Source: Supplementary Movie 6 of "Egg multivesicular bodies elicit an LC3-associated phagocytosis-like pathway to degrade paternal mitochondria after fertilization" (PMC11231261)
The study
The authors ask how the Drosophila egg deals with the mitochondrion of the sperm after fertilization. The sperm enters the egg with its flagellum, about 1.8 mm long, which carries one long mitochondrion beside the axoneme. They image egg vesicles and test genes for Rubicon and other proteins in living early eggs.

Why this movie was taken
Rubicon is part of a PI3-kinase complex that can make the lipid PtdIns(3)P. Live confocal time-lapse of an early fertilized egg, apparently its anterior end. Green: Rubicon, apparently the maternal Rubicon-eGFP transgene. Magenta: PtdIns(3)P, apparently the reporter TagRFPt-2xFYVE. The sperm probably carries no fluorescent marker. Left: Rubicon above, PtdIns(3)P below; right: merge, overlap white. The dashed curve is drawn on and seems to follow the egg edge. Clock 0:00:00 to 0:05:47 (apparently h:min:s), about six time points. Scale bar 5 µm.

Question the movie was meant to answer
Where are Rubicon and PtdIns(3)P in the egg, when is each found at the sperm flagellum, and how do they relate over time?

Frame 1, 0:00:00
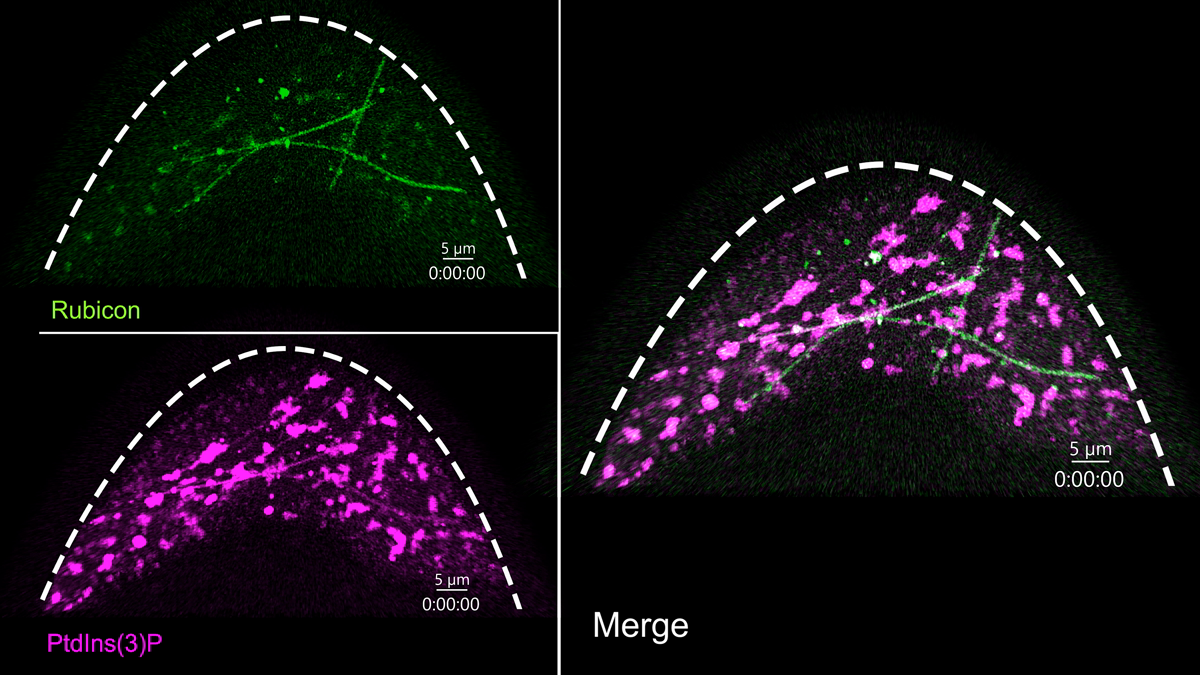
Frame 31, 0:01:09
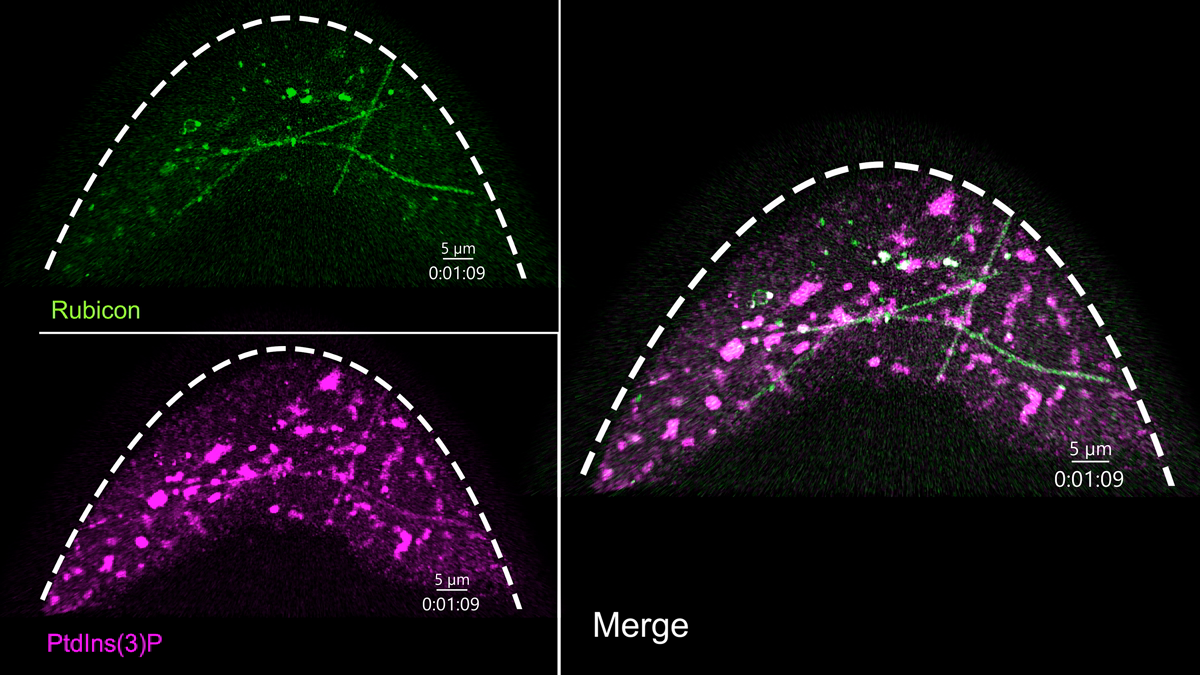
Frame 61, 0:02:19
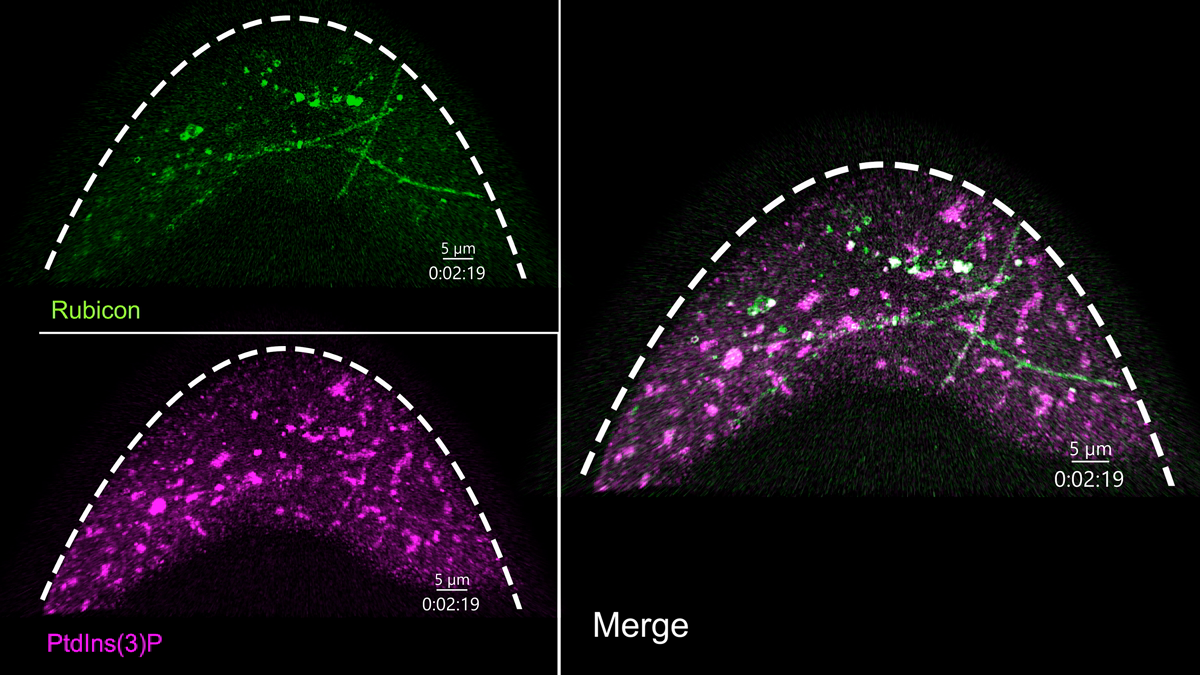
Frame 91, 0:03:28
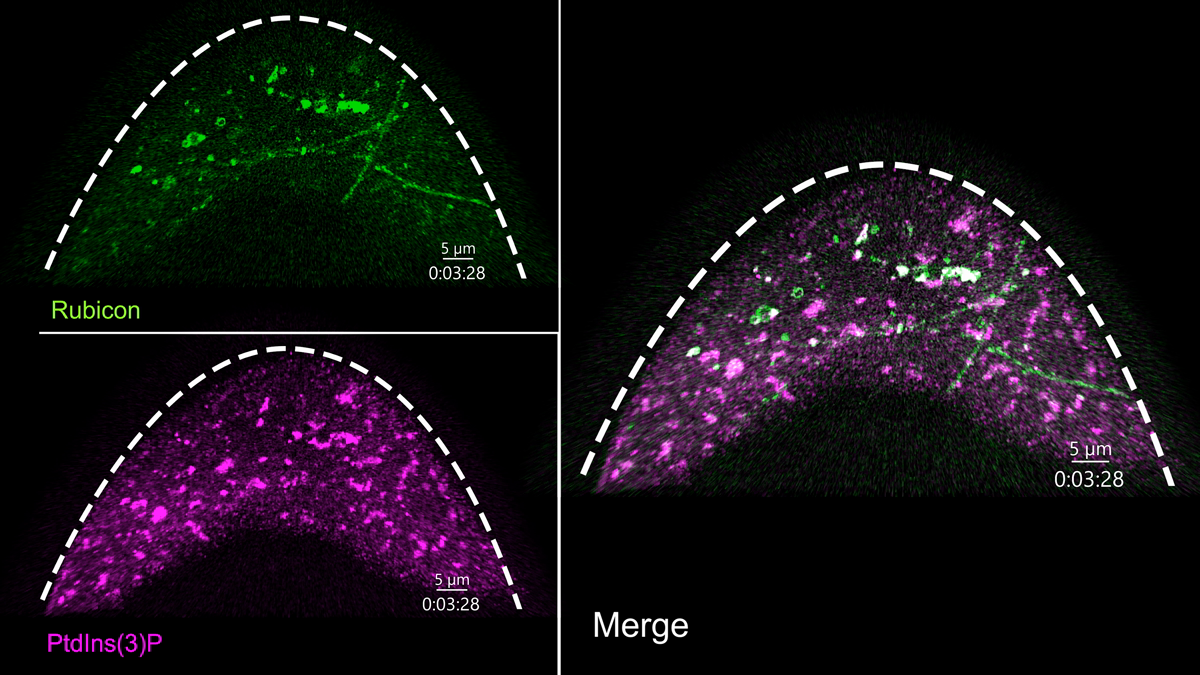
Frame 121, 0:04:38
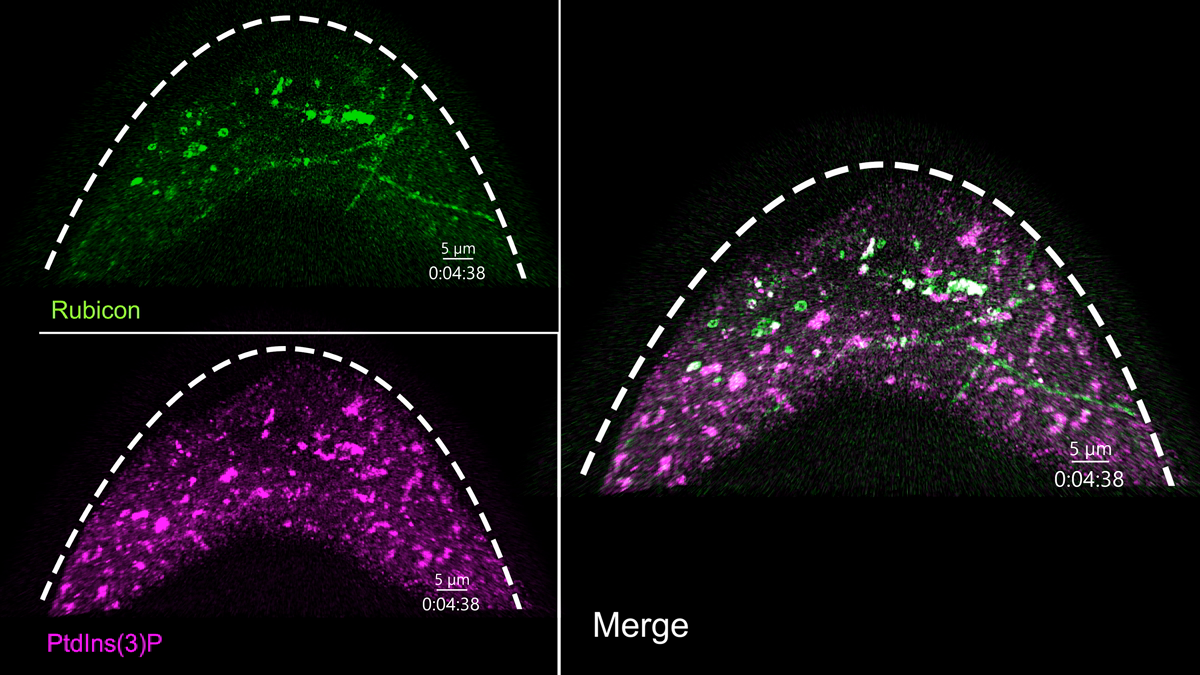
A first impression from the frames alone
Rubicon loads onto vesicles that already hold PtdIns(3)P, and the loaded vesicles gather into a row that reaches the tail. Seen: clusters bright for PtdIns(3)P and faint for Rubicon at 0:00:00 gain Rubicon from 0:01:09. They form a nearly continuous double-positive row by 0:03:28, and at 0:05:47 an arm of it meets the long tail stretch. Established: Rubicon is usually placed upstream, helping Vps34 make PtdIns(3)P in LC3-associated phagocytosis. Inference: on these vesicles Rubicon arrives second, on mature endosomes or multivesicular bodies, perhaps by fusion with small Rubicon vesicles. It could amplify existing lipid or have a later role. The row could be a vesicle platform being assembled for the tail, but overlap in depth could also produce the apparent contact.

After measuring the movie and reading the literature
Rubicon and its lipid mostly appear together
In the one fly egg filmed with both markers, a row of vesicles carrying Rubicon and the lipid PtdIns(3)P fills in within six minutes beside the sperm tail, and at one image per 70 seconds neither marker can be shown to arrive first.

The deciding tests, following single vesicles in 3D and measuring the depth of row and tail, cannot be run on this movie. It is one egg and six images about 70 s apart.

Drosophila eggs dismantle the sperm mitochondrion with multivesicular bodies carrying Rubicon, part of a kinase complex that makes the lipid PtdIns(3)P. The first reader saw vesicles that hold the lipid gain Rubicon, then gather into a row reaching the sperm tail. That would put Rubicon second, against its usual upstream place.

Part of this is real. With panels registered and drift removed, one lipid-bright cluster more than doubled its Rubicon. Of seven clusters tracked it gained most; three rose less and three stayed nearly flat, so the change is not one display setting, but nor is it unique to the row [23]. The Rubicon-bright row grew from 12 to 918 pixels [28].

The order is not established. Only 28% of the final row area was lipid-bright at the start, near the local base rate of 23%; lipid and Rubicon then spread over it in parallel [38]. Of 40 newly Rubicon-bright objects, 26 were lipid-bright when first seen, and 16 lay over earlier lipid against 14.2 expected by chance [17]. Pixels that newly gained Rubicon had strongly raised lipid in the same image (64 against 18) but not clearly in the image before (27 against 22, p = 0.27) [38]. Against me, a null limited to Rubicon-dim places puts earlier lipid above chance in four of five steps, though only one reaches p < 0.05. The reverse test, earlier Rubicon where lipid is new, is raised just as weakly in five of five [28]. Neither marker leads visibly.

Nor does the row travel. The whole field slides by 7-8 µm; with that removed the row fills in where it is, and the patch where it meets the tail was lipid-bright on the tail from the first image [23, 28]. Contact cannot be told from overlap in depth.

The simplest account, about even odds, is that bodies carrying both markers enter the imaged volume or collect beside older ones; the authors describe bodies pre-loaded with Rubicon [7]. Late loading of one cluster, or Rubicon sustaining the lipid, remain possible. For the latter, pixels with Rubicon keep more lipid signal [38], but individual clusters disagree [23].

The paper shows double-positive vesicles, says both markers are on the tail from the start, and calls the events inseparable [4, 5, 7, 9]. Microscopy there already shows bodies clustering at the tail [37]. What is left is the time course of one off-tail row. None of three other movies opened has both markers [14-16].

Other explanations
(1) Second-step loading of Rubicon on FYVE-positive endosomes, about 25%. For: the row cluster (1 of 7 clusters clearly; upper-right weaker) [23]; 4 of 5 steps above the Rubicon-dim null [28]; 45% vs 23% in the first step [38]. Against: only 1 of 5 steps reaches p < 0.05 [28]; objects 16 of 40 vs 14.2 by chance [17]; new Rubicon sits at the cluster's ends and upper side while FYVE-only material stays on the lower edge, which looks like neighbours [18, 23].
(2) Rubicon first, or Rubicon sustaining the lipid, about 20%. For: FYVE in the final 925-px object rises 108 to 175 [23]; FYVE-bright pixels that have Rubicon keep more FYVE (216 to 137) than those without (214 to 100) [38]; earlier Rubicon slightly raised in 5 of 5 steps [28]; rubicon knockdown removes flagellar PtdIns(3)P [4, 7]. Against: no step below p = 0.05 [28]; the upper-right cluster gains Rubicon yet keeps only 40% of its FYVE, and the right cluster keeps 66% with little Rubicon [23]; time-0 FYVE is near saturation [6]; entry of new bodies looks the same.
(3) Bleed-through or display, about 5% as main cause. Against: FYVE-only clusters stay Rubicon-dim [23], and some Rubicon objects have little FYVE [28]. Faint green on magenta clusters in the merge is partly the magenta colour (G about 80) [6]; a little bleed-through is not excluded.
(4) Row touching the tail: cannot be told from overlap in depth; Methods describe 3D imaging and maximum projections [22].

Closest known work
Nearest: PMC11231261 (source, opened in passages, Fig. 5 viewed): same double-positive vesicles, MVB clustering at the tail, order called inseparable. Left as new: only the time course of one off-tail row in one egg. PMC10227080 (opened, passages): Rubicon and Atg8a on glial phagosomes in Drosophila; notes two waves of Vps34 activity in phagosome maturation, the first redundant with a class II PI3K, so lipid before Rubicon would not be surprising; no live order of the two markers in the passages. PMC13155314 (opened, passages): RAB5c helps bring Rubicon and the Vps34 complex to macrophage phagosomes and is needed for PI(3)P; no order on single vesicles in the passages. PMC13640645 (opened, short record, no match): Rubicon as inhibitor of the UVRAG complex. PMC8946653 (abstract only): most early-endosome PI3P comes from Vps34.

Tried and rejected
Object test with fixed thresholds: 16 of 40 new Rubicon objects over earlier FYVE vs 14.2 by chance; low power, wide search window [17]. Pixel tests: detect same-image association strongly, but I had no known example of delayed loading to prove they would detect a lag; the two nulls disagree on how raised the earlier FYVE is [28, 38]. FYVE decline as use of lipid: unsafe, since it also falls in Movie 5 [28]. Row moving to the tail: rejected by drift correction [23, 28]. Automatic tail-peak readout: captured the row itself after the first image, not used [28]. Literature searches found no direct match for Rubicon arriving after PtdIns(3)P [19, 25, 26, 32, 33].

